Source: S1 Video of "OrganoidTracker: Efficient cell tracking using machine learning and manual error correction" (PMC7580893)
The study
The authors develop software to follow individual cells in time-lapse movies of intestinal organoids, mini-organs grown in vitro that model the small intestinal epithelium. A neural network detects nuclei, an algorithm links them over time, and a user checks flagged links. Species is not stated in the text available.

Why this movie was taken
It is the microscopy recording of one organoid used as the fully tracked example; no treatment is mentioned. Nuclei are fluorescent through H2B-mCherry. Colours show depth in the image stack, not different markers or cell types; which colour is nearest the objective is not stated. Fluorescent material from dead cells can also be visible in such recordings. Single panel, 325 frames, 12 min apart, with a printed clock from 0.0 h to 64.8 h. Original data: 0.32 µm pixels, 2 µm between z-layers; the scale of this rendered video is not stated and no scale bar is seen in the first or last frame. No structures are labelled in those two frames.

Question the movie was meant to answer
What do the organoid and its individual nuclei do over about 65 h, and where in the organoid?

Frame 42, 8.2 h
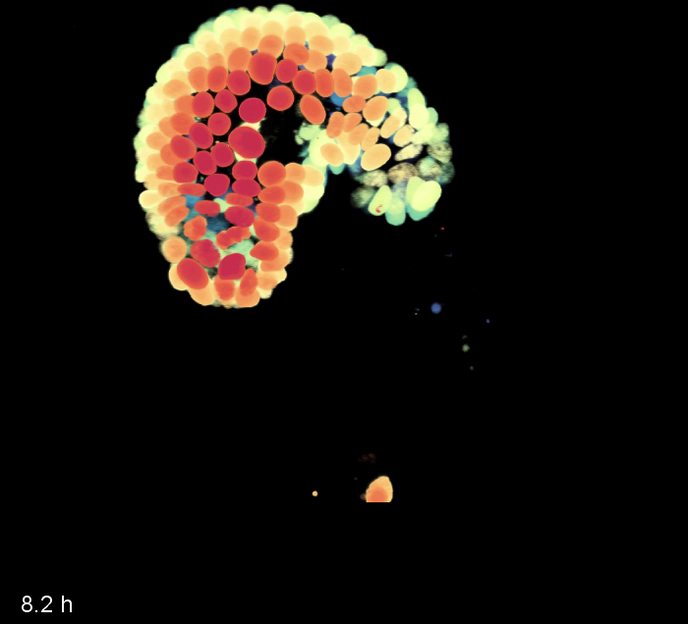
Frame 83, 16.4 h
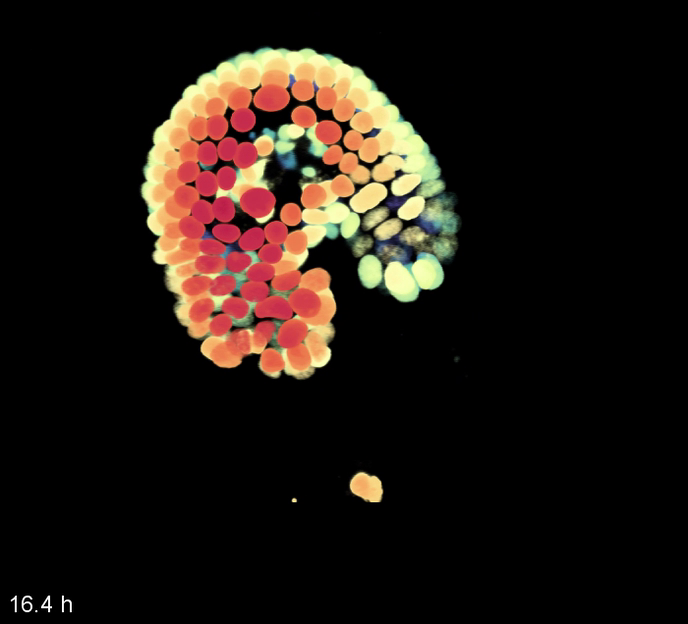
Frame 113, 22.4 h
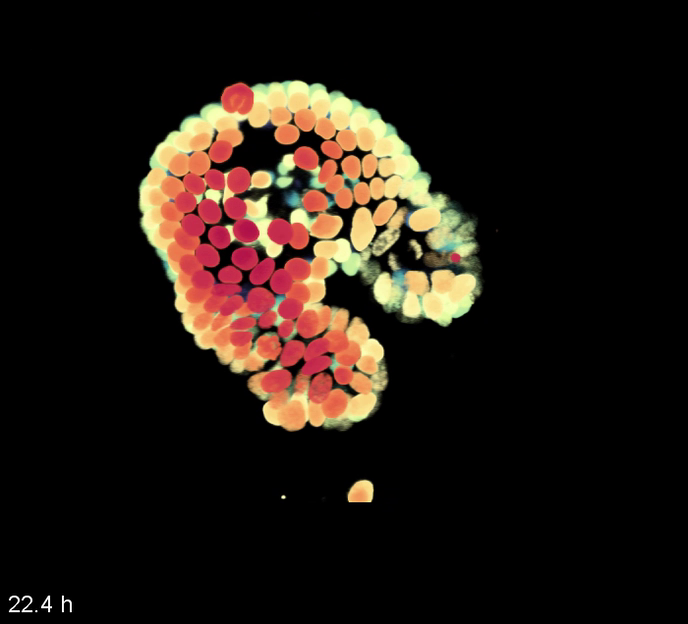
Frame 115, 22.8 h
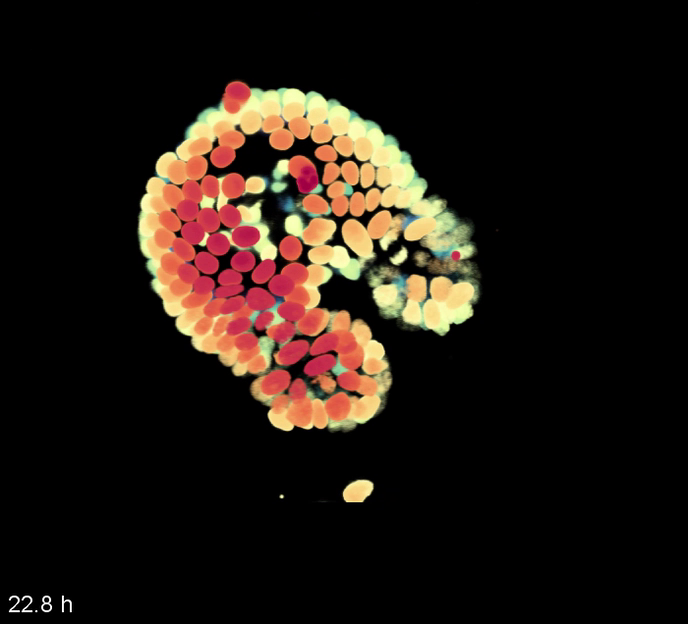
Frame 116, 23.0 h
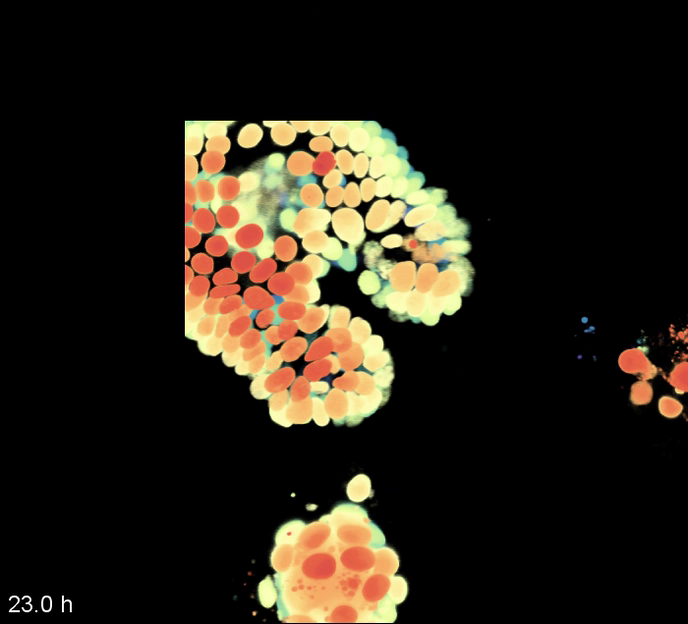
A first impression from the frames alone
Division rounds recur together in two separated buds, about 15 h apart. The notes record mitotic figures in both lobes at about 5-11, 19-24, 30-38 and 47-52 h with quiet periods between, and the authors' reconstruction peaks near 5, 20, 34 and 48-52 h. Established: crypt cells normally cycle asynchronously, although sisters often keep similar cycle times. Inference: shared synchrony over four rounds could come from passaging or seeding, a medium change, circadian gating or an organoid-wide mechanical or luminal signal. Lineage inheritance alone would not obviously keep two distant buds in phase.

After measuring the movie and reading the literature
Gut organoid buds start synchronised, then drift apart
In one mini-gut, cells in two buds divided in three roughly shared waves about 14-15 hours apart, but in the fourth wave the buds were out of step; a common start followed by drift is enough to explain most of this.

Crypt cells usually divide out of step, so waves shared by two separated buds would be notable. The first reader saw four shared waves and doubted that inheritance alone could keep the buds together.

Three of the four waves are shared, in one organoid. In the raw movie, condensed or dividing nuclei appear in both lobes near 5-7 h and 20-21 h, and none are evident in the sampled quiet frames; this was an eye check. The authors' histogram, which I read as about 306 divisions, has means at 6.7, 21.9 and 36.0 h and then a broad smear. Divisions are burstier than Poisson before 43 h and not after. Whole-run periodicity beats a uniform null but not one in which divisions come in clusters of four. In the authors' time-to-division video, bud activity correlates at +0.62 for 0-42 h and -0.50 for 42-62 h. The whole-run value, +0.28, is not significant (13% of shifts match it), and the early part has no test of its own.

Is continuing coupling needed? In the one crypt with readable lineages, 18 of 18 dividing founders first divide at 5-12.5 h and the spread grows from 2.2 to 4.7 h. Slopes of cycle length on birth time are positive in 3 of 3 generations, two nominally significant, opposite to catch-up. An uncoupled simulation gives coherence of 0.35 (0.23-0.48) for 14-43 h against 0.43 observed. Drift from a shared start is therefore compatible with the data.

Several measurements go the other way. Observed coherence is above the simulated median, observed troughs reach zero where the simulation keeps about 3-4 divisions per hour, and wave widths in the histogram stay near 3 h through wave 3. Weak coupling is not excluded. The simulation took the first wave as input and did not model two buds.

The cause of the common start is untested. The same group seeds dissociated organoids one day before imaging (PMC9708068). Related founders are a rival: clustering is not significant with five clonal phases (p 0.10), and unassigned trees first divide anywhere from about 2 to 16 h. Published stem and TA cycles of 15.5 and 14.1 h are near the wave spacing; organoid clocks self-synchronise, but the best period is not 24 h.

The source already states that divisions were "initially synchronized, while later in time this synchronization was less apparent" and plots it in Fig 5D. Only the bud comparison and the drift check are added. Figs 1-4 and S1 Appendix were not opened. With no second organoid, this remains a small addition to a published observation.

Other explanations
1. Organoid-wide signal or weak coupling during waves 1-3: about 20%. For: three in-phase waves, troughs deeper and coherence slightly above the uncoupled model. Against: 3 of 3 slopes positive, wave-4 divergence, coherence within the simulated range.
2. Circadian gating of every wave: about 5%. For: passaged mouse jejunal organoids self-synchronise PER2 within 12 h (PMC4142732). In the 30-64 h part, vector strength at 24 h (0.31) exceeds that at 14.5 h (0.21), though that window holds barely 1.4 such cycles. Against: over the whole run the best of periods 8-25.5 h is 14.5 h; no catch-up. A clock that set only the first phase is not excluded.
3. Detection or field-of-view artefact: about 5%. Against: tracking was manually corrected, waves 1-2 precede the field shift at 23 h, and quiet frames are sharp.
Separate question, origin of the common phase: related founders. For: founder clustering p is 0.0004 if 18 independent, 0.03 for 9 clonal phases, 0.10 for 5, 0.25 for 3 (14.5 h). Against: three coloured founders per bud divide early in both buds (about 5-8 h left, 6-9 h right; read by eye). Their ancestry is unknown, and among black trees not assigned to a bud first divisions run from about 2 to 16 h, so founder synchrony across the whole organoid is looser than in the S1 Fig crypt.

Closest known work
Nearest: PMC7580893 (the source, opened): states and plots initial synchrony and its loss in this organoid. Left as new: only the comparison between buds and the passive-drift check.
PMC9708068 (opened in passages; same group, nine mouse organoid crypts): sister cycle correlation 0.80, skew-normal cycles (location 12.2 h, scale 5.2 h), seeding one day before imaging. No passage on synchrony between crypts was returned; its lineage figure was not viewed.
PMC10438469 (opened in passages): cycles of 15.5 h stem, 14.1 h TA, 12.5 h enterocyte, near the wave spacing; no synchrony match returned.
PMC4142732 (opened in passages): PER2 self-synchronisation in organoids, not divisions.
PMC4299496 (abstract opening only): clock-cell cycle locking in fibroblasts.
From memory, not opened and not found by search: Matsu-ura et al. 2016, clock-cell cycle coupling in enteroids; a lead only, so the literature search on coupling is incomplete.

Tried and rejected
Four shared waves: not supported, wave 4 is anti-correlated between buds (-0.50). Strong phase-restoring coupling: no negative slope in 3 of 3 generations. 24 h rhythm: weaker than 14.5 h over the whole run, but stronger in the short 30-64 h part. Uniform division times: rejected against a uniform null; whole-run periodicity is not significant against clustered events.
Not run: shift test for 0-42 h alone, two-bud simulation, simulation with mother-daughter correlation, lineage test for the left bud, and automatic mitosis counting in the depth-coloured movie. Lineage times and bar heights were read by eye; movie end at 65 h truncates late generations.

